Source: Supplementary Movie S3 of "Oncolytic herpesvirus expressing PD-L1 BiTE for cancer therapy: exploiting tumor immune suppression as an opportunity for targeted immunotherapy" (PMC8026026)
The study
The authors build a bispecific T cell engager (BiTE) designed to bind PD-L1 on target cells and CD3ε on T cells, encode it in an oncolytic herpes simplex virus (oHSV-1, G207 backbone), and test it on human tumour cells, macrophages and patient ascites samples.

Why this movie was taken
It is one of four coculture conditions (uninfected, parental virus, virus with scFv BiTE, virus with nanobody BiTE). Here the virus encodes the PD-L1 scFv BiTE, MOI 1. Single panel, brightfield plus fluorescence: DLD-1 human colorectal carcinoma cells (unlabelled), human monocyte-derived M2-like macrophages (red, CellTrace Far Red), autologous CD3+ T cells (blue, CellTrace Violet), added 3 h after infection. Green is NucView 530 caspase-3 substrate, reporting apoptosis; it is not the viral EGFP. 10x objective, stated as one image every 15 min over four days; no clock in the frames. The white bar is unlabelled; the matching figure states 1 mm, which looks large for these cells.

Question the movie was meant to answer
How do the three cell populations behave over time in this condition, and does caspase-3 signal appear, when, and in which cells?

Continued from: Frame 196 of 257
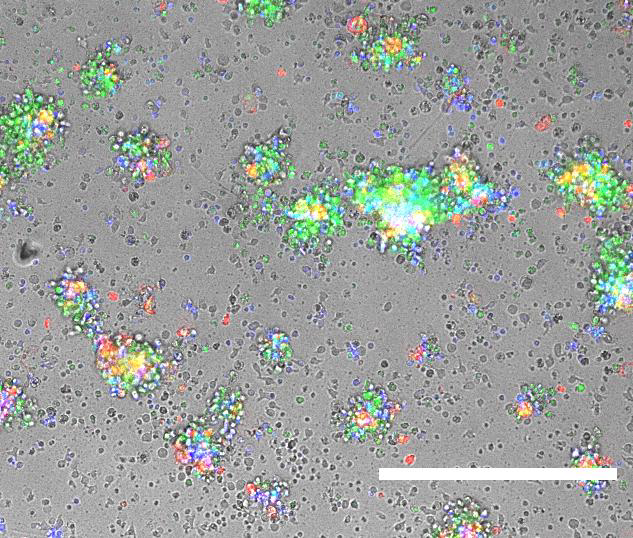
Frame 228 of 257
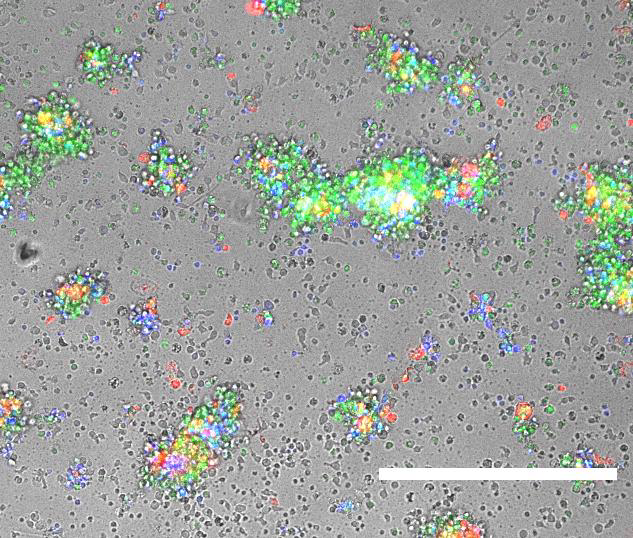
T cells and macrophages still have enough live cells to pull clusters together over about eight hours, while NucView in the central mass largely levels off. That mass stays compact. The NucView-rich rosettes on its left join it late as a chain, and the macrophage-rich group on its right loosens, then reattaches, its core still partly NucView-poor. The dense macrophage mass at the lower left breaks from its upper partner, travels toward the T-cell-rich group below and fuses with it, taking in a small T-cell cluster. BiTE bridging or integrin adhesion could sustain this.

New small T-cell clumps form between the large clusters with little NucView, so activation-induced death is not universal. More isolated rounded cells now show faint NucView, suggesting late viral or soluble killing, although most remain negative.

The shrunken, granular macrophage barely moves and keeps its label without obvious NucView, which favours caspase-3-independent death or inactivity over brief contraction.

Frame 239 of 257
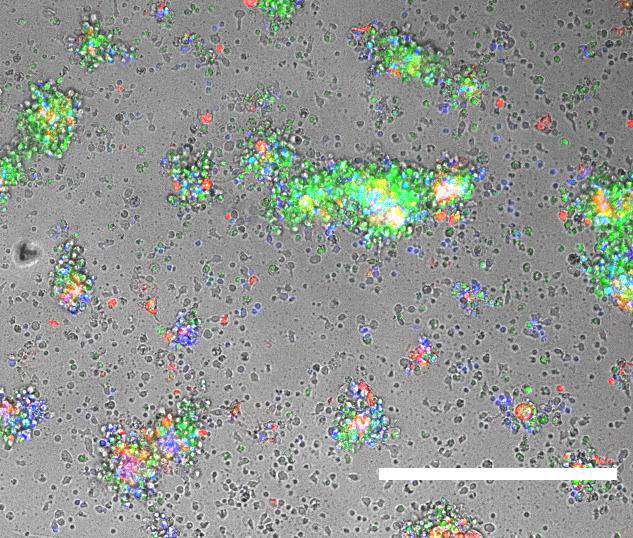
T cells are still finding and engaging macrophages in small groups over less than three hours, while apoptosis in the central mass shows no clear further wave. One of the new T-cell clumps travels as a unit to the macrophage group at the left edge and joins it. Other T cells gather around a round, label-retaining macrophage at the lower right. These cells are therefore alive and motile, and BiTE bridging could favour the new contacts, as could chemokines or integrins.

The macrophage-rich group beside the central mass contracts, and its formerly NucView-poor core now overlaps both NucView and T-cell dye. This fits delayed macrophage killing, although compaction also stacks signals from neighbouring cells. The rosettes to the left of the mass merge with it more closely.

The lower-left fusion I described loosens again into two linked lobes, so even late adhesions are reversible. The shrunken, granular macrophage remains unchanged and without obvious NucView, and most isolated rounded DLD-1 cells stay negative or faint.

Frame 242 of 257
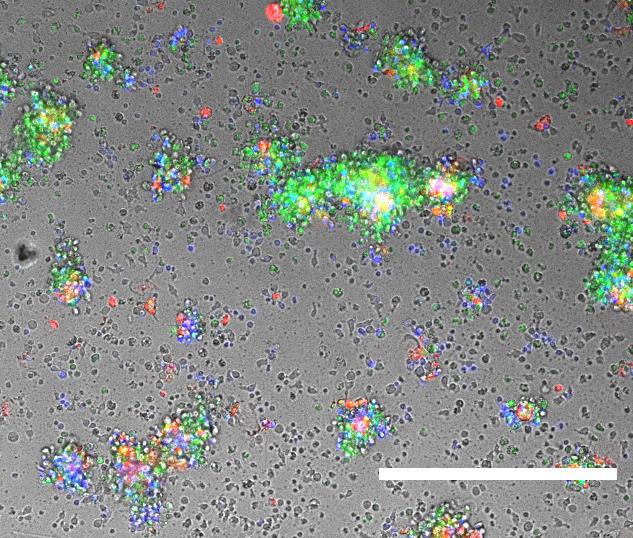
T cells and macrophages remain mobile over these roughly 45 minutes. The T-cell-coated macrophage group at the left edge travels into the field toward the paired lower-left lobes, most of the distance in the first step. A T-cell-rich clump from below then docks on the nearer lobe. Another T-cell clump closes around its neighbouring macrophage, and T cells tighten into a rosette around the round macrophage at the lower right. BiTE bridging could stabilise these contacts, but chemokines and integrins remain plausible.

Attachment is still selective and reversible: an elongated macrophage and its T cells part from the upper NucView-rich cluster, while a small rosette below the central mass loosens and its macrophage stretches out processes, a sign that it is alive.

NucView shows no new wave. In the macrophage group beside the central mass, its overlap with the core declines again, so my reading of delayed macrophage killing there was too strong; overlying positive cells may have contributed. Isolated DLD-1 cells stay mostly negative or faint.

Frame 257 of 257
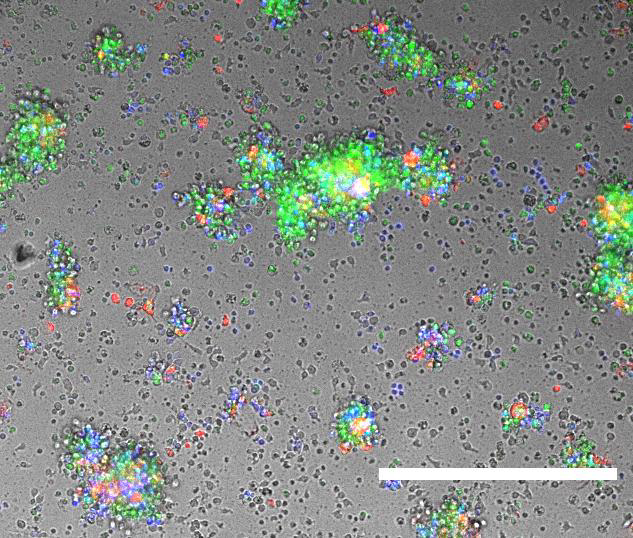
T cells and macrophages remain strong enough to build new assemblies in the last three to four hours, while NucView shows no further wave. At the lower left, the incoming T-cell-coated group touches the paired lobes, separates, then fuses with them late into one dense, only moderately NucView-positive cluster. A T-cell–macrophage rosette also travels to the left side of the central assembly, and the rosette that had loosened below it disperses further before T cells regroup on its macrophages. BiTE bridging could stabilise these contacts, with integrins and chemokines contributing.

The macrophage group beside the central mass loosens, and its brightest macrophage label now lies partly apart from NucView, so some of the earlier overlap probably came from stacked neighbours.

The movie ends with apoptosis concentrated in mixed clusters covering about 8% of the field, while roughly four in five isolated small cells show no clear NucView. Macrophage-labelled area is down to about 40% of its level before the wave, so survivors are a minority. The parental-virus culture ends with about a seventh of the NucView signal and no comparable late loss of macrophage label, so the BiTE probably accounts for most of the clustering and killing. T-cell death and debris capture may still supply part of the signal.

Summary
Infected DLD-1 cells should supply a BiTE that bridges CD3ε on T cells to PD-L1 on macrophages or tumour cells; the movie shows the resulting cell behaviour, not the bridging itself. At nominal 15-minute spacing, T cells start small, round and loosely settled, then gather on macrophages: the share of macrophage area overlapped by T-cell dye rises from 5% to 29% by about 5 h and to 46% by 21 h. With parental virus it stays near 12%. DLD-1 cells round up from about 9 h, often without attached T cells. Macrophage–T-cell clusters migrate, merge and part, sweeping up loosened tumour cells; by about 33 h (frame 133) the layer is mostly broken up, whereas the parental-virus layer keeps many flat cells.

NucView is credible but sparse from about 25–28 h, spreads through mixed clusters near 36–37 h, deepens through 41–49 h, then mostly levels off. Macrophage-labelled area halves during that wave. Some T cells and macrophages stay motile to the end, at 64 h nominal. Four days would need about 384 images, and many single steps between frames 127 and 177 jump as far as two to ten ordinary ones, so later times are minimum estimates.

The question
Largely answered. T cells cluster on macrophages (frames 7–86), tumour cells round and detach (36–133), and caspase-3 signal appears sparsely around frames 100–126, then widely by frame 150. It concentrates in mixed clusters (166–257), while about four in five isolated small cells stay negative.

The other conditions locate the cause. Uninfected cells show no NucView signal; parental virus ends near 1% of the field, against 8% here; and the nanobody-BiTE virus repeats the clustering, the apoptosis and the macrophage-label loss. The BiTE therefore probably drives most of what is seen, within the limits of one field per condition.

Cell identity is less clear. Much of the signal lies among unlabelled cells, probably DLD-1, though T cells that diluted their dye by dividing could contribute, and some overlaps T-cell dye. Overlap with macrophage label, together with label loss, supports macrophage death, but masking, stacking or engulfed debris affect both, and a minority keep their label.

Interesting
1. T cells coat macrophages a day or more before widespread caspase-3 activation, only in the BiTE cultures. BiTE or effector molecules may need to reach a threshold. The lag is clear, its cause speculative, and missing frames exaggerate the abruptness of the rise. Measure BiTE, CD69 and granzyme B over time, and add purified BiTE early.

2. DLD-1 cells round and detach without attached T cells, far more than with parental virus, yet most isolated ones stay NucView-negative. IFNγ and TNFα from engaged T cells kill bystander tumour cells in another system (PMC11967296), and HSV proteins restrain caspase activation (PMC4859980). Both could apply here, but neither is shown. Neutralise IFNγ and TNFα, and combine a viral reporter with a membrane-permeability dye and necroptosis inhibitors.

3. Macrophages carry T-cell coats between clusters and seem to gather loosened tumour cells, possibly concentrating targets and killing, before losing their own label. The movement is clear, its benefit a guess, since clusters could simply collect dying cells. Compare macrophage depletion, LFA-1 blockade and PD-L1-deficient macrophages while tracking labelled DLD-1 cells.

